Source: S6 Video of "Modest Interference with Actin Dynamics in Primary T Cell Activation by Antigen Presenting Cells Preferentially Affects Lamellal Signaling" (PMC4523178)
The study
The authors use a low dose of Jasplakinolide, a drug that stabilises F-actin, to interfere mildly with actin in primary mouse T cells, and test how this affects where signalling proteins go, and how active they are, when T cells are activated by antigen-presenting cells (APCs).

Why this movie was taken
It is one of a series, each with a different fluorescent sensor. In vitro primed 5C.C7 TCR transgenic CD4+ T cells, transduced with LAT-GFP (a signalling adaptor) and treated with 40 nM Jasplakinolide, are mixed with CH27 B cell lymphoma APCs loaded with 10 μM MCC agonist peptide, at 37°C. Two T cells, left and right, are of interest. The caption describes DIC on top and, below, a top-down maximum projection of LAT-GFP fluorescence (21 planes, 1 μm apart) in false colour, blue low to red high; the frames checked show only a greyscale DIC-like view, so the fluorescence panel may be missing. Frames are 20 s apart, played at 2 per second. No clock or scale bar is visible.

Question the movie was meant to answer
Under the drug, do the T cells engage APCs, when, and where is LAT-GFP over time relative to any contact?

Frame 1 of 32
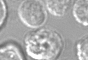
A CD4+ T cell scans APC surfaces with its T cell receptor. When 5C.C7 receptors meet MCC peptide on MHC class II of a CH27 B cell, known work shows that Lck and ZAP-70 phosphorylate LAT, a membrane adaptor that gathers PLCγ, Grb2 and other effectors. Meanwhile, actin polymerises at the contact edge, spreads the T cell over the APC within a minute or two, and helps carry signalling complexes toward the interface centre. That depends on filaments turning over, and 40 nM Jasplakinolide, by stabilising F-actin, should hinder it mildly. The experiment asks whether coupling still forms and whether LAT still concentrates there.

At this moment the cells are mostly separate and rounded, with open medium between several of them. One smooth-surfaced cell lies against, or almost against, a cell roughly a third wider with coarse, granular cytoplasm, but both keep convex outlines and no broad, flattened interface has formed. This could be a first touch or mere crowding. The granular cell is probably the APC: in other couples of this series the T cell is the smaller, smoother partner, and one APC there is similarly granular, so the texture need not mean stress. DIC shape alone still cannot prove identity. The contrast reports optical gradients only; without the fluorescence panel, LAT-GFP distribution and T cell activation cannot be judged here.

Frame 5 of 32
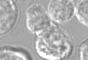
The smooth cell, probably the T cell, converts a loose touch into a tight couple with the granular cell, probably the CH27 APC. For about 40 s the two only lie close together with round outlines, so the earlier apposition was not yet coupling. Small ruffles then appear at the contact, and within the next 20 s the smooth cell loses its roundness, turns angular and presses against its partner along a broad interface.

This fast step fits T cell receptor signalling through Vav and Rac to WAVE and Arp2/3, which in other work drives branched actin to spread the T cell edge, while LFA-1 binding ICAM-1 holds the contact. If so, 40 nM Jasplakinolide leaves enough actin dynamics for spreading. The granular cell's contents also shift, probably because it is pushed or turned. Two neighbouring cells come to touch yet stay round, so touching alone need not cause this deformation. LAT recruitment remains untested here.

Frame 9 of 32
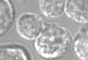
The smooth cell, still presumed to be the T cell, stays tightly coupled to its granular partner for 80 s while its free side rounds up. Within 20 s it loses most of its angular shape, and by the end it is round apart from a flattened side facing the partner. The two cell centres, about a fifth closer than before the contact tightened, do not move apart again, so the cell rounds up without letting go. Small protrusions persist at one edge of the contact, and the cell body travels some 25° around the partner, away from the upper neighbour.

Cortical myosin tension probably restores the round body while integrin adhesion holds the contact. In earlier work, T cells bound to antigen-presenting B cells stopped and rounded up (reviewed in PMC5747518), so this fits a maturing couple better than failed spreading, although overlap of the two cells in depth could exaggerate the closeness. Two other drug-treated couples in this series also keep a flat interface under a round cell body. Another cell now reaches the granular cell's far side, without visible deformation.

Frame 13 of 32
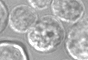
The smooth cell, presumed T cell, keeps hold of its granular partner for another 80 s without spreading further. Its body stays round, its distance from the partner stays the same, and its flattened side follows the partner even as the neighbours shift, so adhesion, probably LFA-1 on ICAM-1, outlasts the brief burst of protrusion. By the end the contact is no broader and its border is indistinct, perhaps because the two cells overlap in depth. The persistence makes a failed, releasing contact less likely, but a stable couple is not yet proof of T cell receptor signalling.

The cell that reached the granular cell's far side separates again, so that touch was passing. Inside the granular cell, a dark round body, possibly a vacuole or a nuclear feature, becomes distinct again within about 40 s. A similar dark body was visible before coupling and faded as the contact formed, so its return more likely reflects rotation or focus than a new vacuole. The clear margin opposite the granules was also there at the start, which argues against fresh blebbing. Where LAT sits remains unknown.

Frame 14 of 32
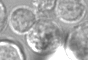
The upper neighbour, rounded 20 s ago, now appears to push a ruffled, thin sheet into the gap above the granular cell, reaching the spot where the smooth cell touches it. So fast a protrusion would need new branched actin, probably Arp2/3-driven, suggesting that 40 nM Jasplakinolide still permits local assembly if this cell is a treated T cell. It could be a second T cell probing the presumed APC, but the sheet might instead belong to the granular cell's own clear margin.

The smooth cell holds its position but looks rounder, with a distinct, convex border toward its partner. Cortical tension probably dominates over spreading here, and the flattened side I described earlier is now less secure, though a focus shift may contribute. The granular cell's far margin is lost beneath glare, probably from an out-of-focus body, so its apparent disruption is not evidence of lysis. LAT remains unseen.

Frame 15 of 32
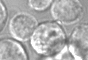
The presumed T cell stays attached to its granular partner while sliding roughly 10° around it: within 20 s the partner moves more than it does, yet the two centres stay equally far apart. Its distinct convex border gives way to a contact that follows the partner's curve. Adhesion, probably through LFA-1 and ICAM-1, may be holding a soft cortex against a stiffer cell, although a change of focus, which also darkens the granular cell's rim, could hide the border. The cell shows no new protrusions.

The upper neighbour is now smooth and round, with open medium below it, so the sheet I described was either withdrawn within 20 s or not its own. It is weak evidence that actin assembly continues under Jasplakinolide.

The upper-right neighbour, still round, meets the granular cell at one narrow point marked by a small bright knob, a first touch that could let a second T cell sample the presumed APC. The large right-hand cell also touches it without flattening. The granular cell regains a continuous outline, which argues against lysis, while its contents have rearranged, probably by rotation or focus. LAT remains unseen, so signalling is untested.

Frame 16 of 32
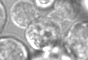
The upper-right neighbour, round with a point contact 20 s ago, abruptly loses its round outline and draws close to the granular cell. Its lower margin turns irregular and tapered, and lies along the partner. This repeats the change the smooth cell went through when it first pressed onto the same partner, so it may be a second T cell coupling, with actin-driven spreading still possible under Jasplakinolide. The margins are blurred and an out-of-focus body is moving in behind the cell, so passive pushing, overlap or a focus change could contribute.

The smooth cell, presumed first T cell, stays attached but pivots some 15-20° around the granular cell, back the way it came. It travels about half its own diameter while the granular cell moves much less, so the two are not simply carried together; their centres keep the same distance. Adhesion, probably LFA-1 on ICAM-1, seems firm enough to hold and mobile enough to slide. The cell stays nearly round with no clear leading edge, so a push from neighbours or local flow could explain the movement as well as crawling. LAT-GFP is still not visible, so coupling cannot be linked to signalling.

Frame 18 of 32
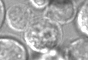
The upper-right neighbour now seems to settle onto the granular cell, making it a candidate for the second T cell of interest. Its free side becomes a smooth, rounded rim by 20 s, while its near side is still irregular with a small bright knob at the edge. By 40 s the knob is gone and the near side follows the granular cell's curve over a broad stretch. The cell also stays closer to its partner than when it only touched at a point. If it is a treated T cell, this fits early coupling: integrin adhesion plus some actin-driven spreading despite Jasplakinolide. Overlap in depth or passive pressing remains possible.

The smooth cell, presumed first T cell, looks rounder at 20 s and drifts roughly 10° around the granular cell, which barely moves. Its near border blurs, but the distance between the two cells does not change, so the blur is more likely focus or overlap than a loosening contact. The large right-hand cell pulls away undeformed, so its touch was passing. LAT remains unseen.

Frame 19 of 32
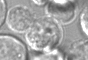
The smooth cell, presumed first T cell, keeps its hold on the granular partner, and the contact itself has not visibly changed. Its cytoplasm appears to run up to the partner along a broad front, with a notch where the two outlines meet below, but the two cells are no closer than 20 s ago, so sharper focus or overlap probably accounts for the clearer view. Its free side stays rounded with only small bumps, so cortical tension probably dominates away from the contact, with no sign of large-scale spreading.

The upper-right neighbour also stays against the granular cell, while its free rim becomes smoother and more evenly curved. This could be a second T cell rounding up after attachment, as the first one did, but a dark shadow, probably from an out-of-focus body, hides much of it, and passive contact remains possible.

The granular cell's dark inner body is more distinct and its contents look rearranged, which rotation or focus could explain; its outline remains intact. Two lasting contacts under Jasplakinolide are plausible, but LAT recruitment is still untested.

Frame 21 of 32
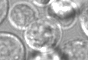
The smooth cell, presumed first T cell, looks almost circular again yet stays attached: within 20 s it slides some 10° around the granular partner, away from the lower-left neighbour, then nearly stops. The two centres stay equally far apart throughout, so the contact creeps without opening. Cortical myosin tension probably keeps the body round while LFA-1–ICAM-1 bonds break and reform beneath it. It shows no leading edge, and its broad pale rim is probably a focus halo rather than a lamellipodium.

The upper-right neighbour almost holds its place at first, then moves down along the granular cell in the next 20 s, staying smooth and rounded. An out-of-focus body moves the same way above it, so pushing may explain this better than crawling. Because the two cells moved at different times, simple rotation of the granular cell is unlikely. Both contacts persist under Jasplakinolide without spreading; LAT remains unseen.

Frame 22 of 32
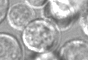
The two attached cells, presumed T cells, keep hold of the granular cell without obvious new spreading. The smooth cell stays nearly round and its cytoplasm still meets the partner. The partner's border there is now crisp and convex, so the cell has not deeply indented it. Cortical tension probably still outweighs protrusion while integrins keep a limited contact.

The upper-right neighbour shifts across the top of the granular cell toward the smooth cell. Its opposite margins move the same way, which suggests translation more than actin-driven spreading. It fits the granular cell's curve closely, but the out-of-focus body above could be pushing it.

Most cells share a sideways shift, so only relative movement is informative. A change of focus may account for the sharper borders and rearranged granules. The granular cell's clear margin persists on the side away from the smooth cell, much as it was before coupling, so it is not evidence of damage caused by the contact. An upper-middle cell also approaches the smooth cell without deforming it. LAT remains unseen.

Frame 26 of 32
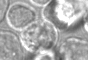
The two presumed T cells keep their places on the granular cell for another 80 s, so both contacts now look lasting. For the first 60 s the smooth cell stays nearly round beside a convex partner border, with cortical tension probably still prevailing. In the last 20 s it appears to flatten along the partner, as if adhesion had briefly drawn the contact wider. However, rims and granules change across several cells at once, so a focus shift could produce much of this, and renewed actin-driven spreading is not shown.

The upper-right neighbour follows the granular cell's curve along a broad side while its free rim stays smooth, which fits a settled, integrin-held contact under Jasplakinolide better than active spreading. Its lower rim is finally lost near the out-of-focus body, so retraction cannot be inferred. The right-hand cell touches or nearly touches the granular cell, then separates undeformed, again a passing contact. The granular cell's more irregular outline is not secure evidence of damage. LAT remains unseen.

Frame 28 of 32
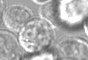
The smooth cell and the upper-right neighbour, both presumed T cells, stay attached to the granular cell, and the three now move as a group. In the last 20 s all shift the same way, toward the lower-left cell, which hardly moves, while the out-of-focus body does not follow. Integrin bonds, probably LFA-1 on ICAM-1, could carry that movement between cells, although a shared push or flow cannot be excluded.

The upper-right neighbour's border with the granular cell blurs at 20 s, then reappears as a sharp line following its curve to a pointed outer end. This is its clearest interface so far, perhaps a flattened contact with a small actin-supported edge, so stable adhesion seems compatible with 40 nM Jasplakinolide. Better focus may simply have revealed it.

The smooth cell shows no leading edge. Its near border gives way to the granular cell's crisp, convex outline, suggesting overlap in depth; the widened contact I suggested last time is therefore not secure. LAT remains unseen.

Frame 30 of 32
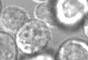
The upper-right neighbour, presumed second T cell, rounds up on its free side while staying fitted to the granular cell. In the first 20 s its rim becomes a smooth arc and advances toward the smooth cell, although the granular cell scarcely moves. The near end of the contact shifts with it and the outer end stays roughly in place, so the interface may widen slightly. This could be adhesion, probably LFA-1 on ICAM-1, spreading as cortical tension rounds the body, but clearer focus may have revealed much of that rim. The pointed outer end I linked to actin is lost, then returns small and frayed, so it is weak evidence of protrusion.

The smooth cell keeps its contact without spreading. In the last 20 s nearly every cell shifts the same way, probably field drift. The granular cell's contents return to almost their earlier pattern, arguing against net rotation or breakdown. The right-hand cell separates undeformed. LAT remains unseen.

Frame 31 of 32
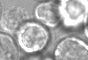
The presumed second T cell, the upper-right neighbour, now has a complete edge of its own: an elongated body whose slightly hollowed side runs along the granular cell. A soft T cell moulding to a stiffer presumed APC would look like this, and Jasplakinolide would then still allow the cortex to deform. Yet a dark band now separates the two outlines. It may be only the granular cell's focus halo, but it could also mean slight detachment, so the closely fitted, widening interface I described last time is less secure and may partly have been overlap in depth.

The granular cell's outline looks smaller, with a bright rim all round and rearranged contents, while the smooth cell loses its crisp edge. Such opposite changes in 20 s point to a new focal plane rather than shrinkage, death or ruffling. The smooth cell keeps its place beside the granular cell, so release is not shown. LAT remains unseen.

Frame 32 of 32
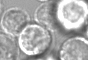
Both presumed T cells end the movie still attached to the granular cell, and neither is spreading. The smooth cell regains a crisp, nearly circular outline that is interrupted only where it meets the partner. Cortical tension therefore probably holds the body round while integrins, likely LFA-1 on ICAM-1, keep the contact, which is as close as it was soon after coupling. Its blurred edge 20 s ago was a matter of focus.

The upper-right neighbour moves down with the granular cell, and its lower side runs close along the partner's curve to a small, frayed tip. The dark gap has narrowed, so the detachment I raised last time is less likely, though its fainter rim leaves overlap possible. The granular cell regains only part of its apparent size and still has a bright rim, so the focal plane has not fully returned; its intact outline argues against lysis. The right-hand cell stays apart and undeformed.

Over the movie, quick coupling, brief shape change and lasting adhesion all seem compatible with 40 nM Jasplakinolide. Without an untreated cell, a drug effect cannot be judged, and LAT-GFP recruitment remains unanswered.

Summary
T cells hold antigen-presenting cells through integrins while TCR signalling recruits LAT and drives actin-based spreading, which needs filament turnover. At 0 s a smooth cell, presumed T cell, lies beside a larger granular cell, presumed CH27 APC. For about 40 s both stay round. Small ruffles appear at the contact at 60 s, and by 80 s the smooth cell is angular and pressed broadly against its partner. Over 60-100 s the two centres come about a fifth closer, and they stay that close to the end (620 s). The smooth cell loses its angular shape within 20 s and by 160 s is round apart from the side at the contact. It moves about 35-40° around the partner by 160 s, then wanders back and forth without a lasting trend. Later apparent widenings (280, 360 and 500 s) came with no lasting change in distance and probably reflect focus or overlap. An upper-right cell, probably the second T cell, touches the granular cell at one point at 280 s, loses its round outline against it at 300 s and lies broadly along it by 340 s. It stays close, although a gap at 600 s left its attachment uncertain. Other neighbours touched without lasting deformation.

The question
The movie answers the question partly. The left presumed T cell engages its partner under 40 nM Jasplakinolide: frames 4-5 (60-80 s) show the change from touch to a tight contact, and frames 6-32 show its persistence. The right one probably joins at frames 15-18 (280-340 s), with a similar sequence of touch, loss of roundness and closer apposition, but an out-of-focus body obscures it, so this is less certain. Cell identities rest on size, texture and likeness to other couples in the series, and could be wrong. LAT-GFP localisation is not answered at all, because no fluorescence is visible; nothing here shows recruitment to, or exclusion from, either contact. Without untreated cells, no feature can be attributed to the drug.

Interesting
1. The left cell's angular, spreading shape was brief, yet the tight contact outlasted it by about 9 min. Adhesion may be sustained with little visible protrusion; other drug-treated couples in the series also keep a flat interface under a round cell body. I am fairly sure of the shape change and the persistence, not of the cause. Compare treated and untreated couples, with and without MCC, using calcium and F-actin reporters.

2. The left cell moved around its partner without letting go, mostly before 160 s, with swings of 10-20° afterwards. A mobile contact could resemble a kinapse rather than a fixed synapse, and T cells on artificial stimulatory spots can stay engaged for hours in that mode (PMC5775504); partner rotation or pushing are alternatives. I am fairly sure of the movement and unsure of the mechanism. Track LAT-GFP and labelled LFA-1 in 3D, with and without LFA-1 blockade.

3. The two presumed T cells seem to use the same APC about 4 min apart, each going from a narrow touch to a deformed contact within about 20-40 s. If both are treated T cells, the drug leaves this step fast and repeatable, and the APC can still present after its first couple. My confidence is moderate, because the second cell is partly hidden. Use a membrane dye and z-stacks to measure both interfaces, with and without drug.

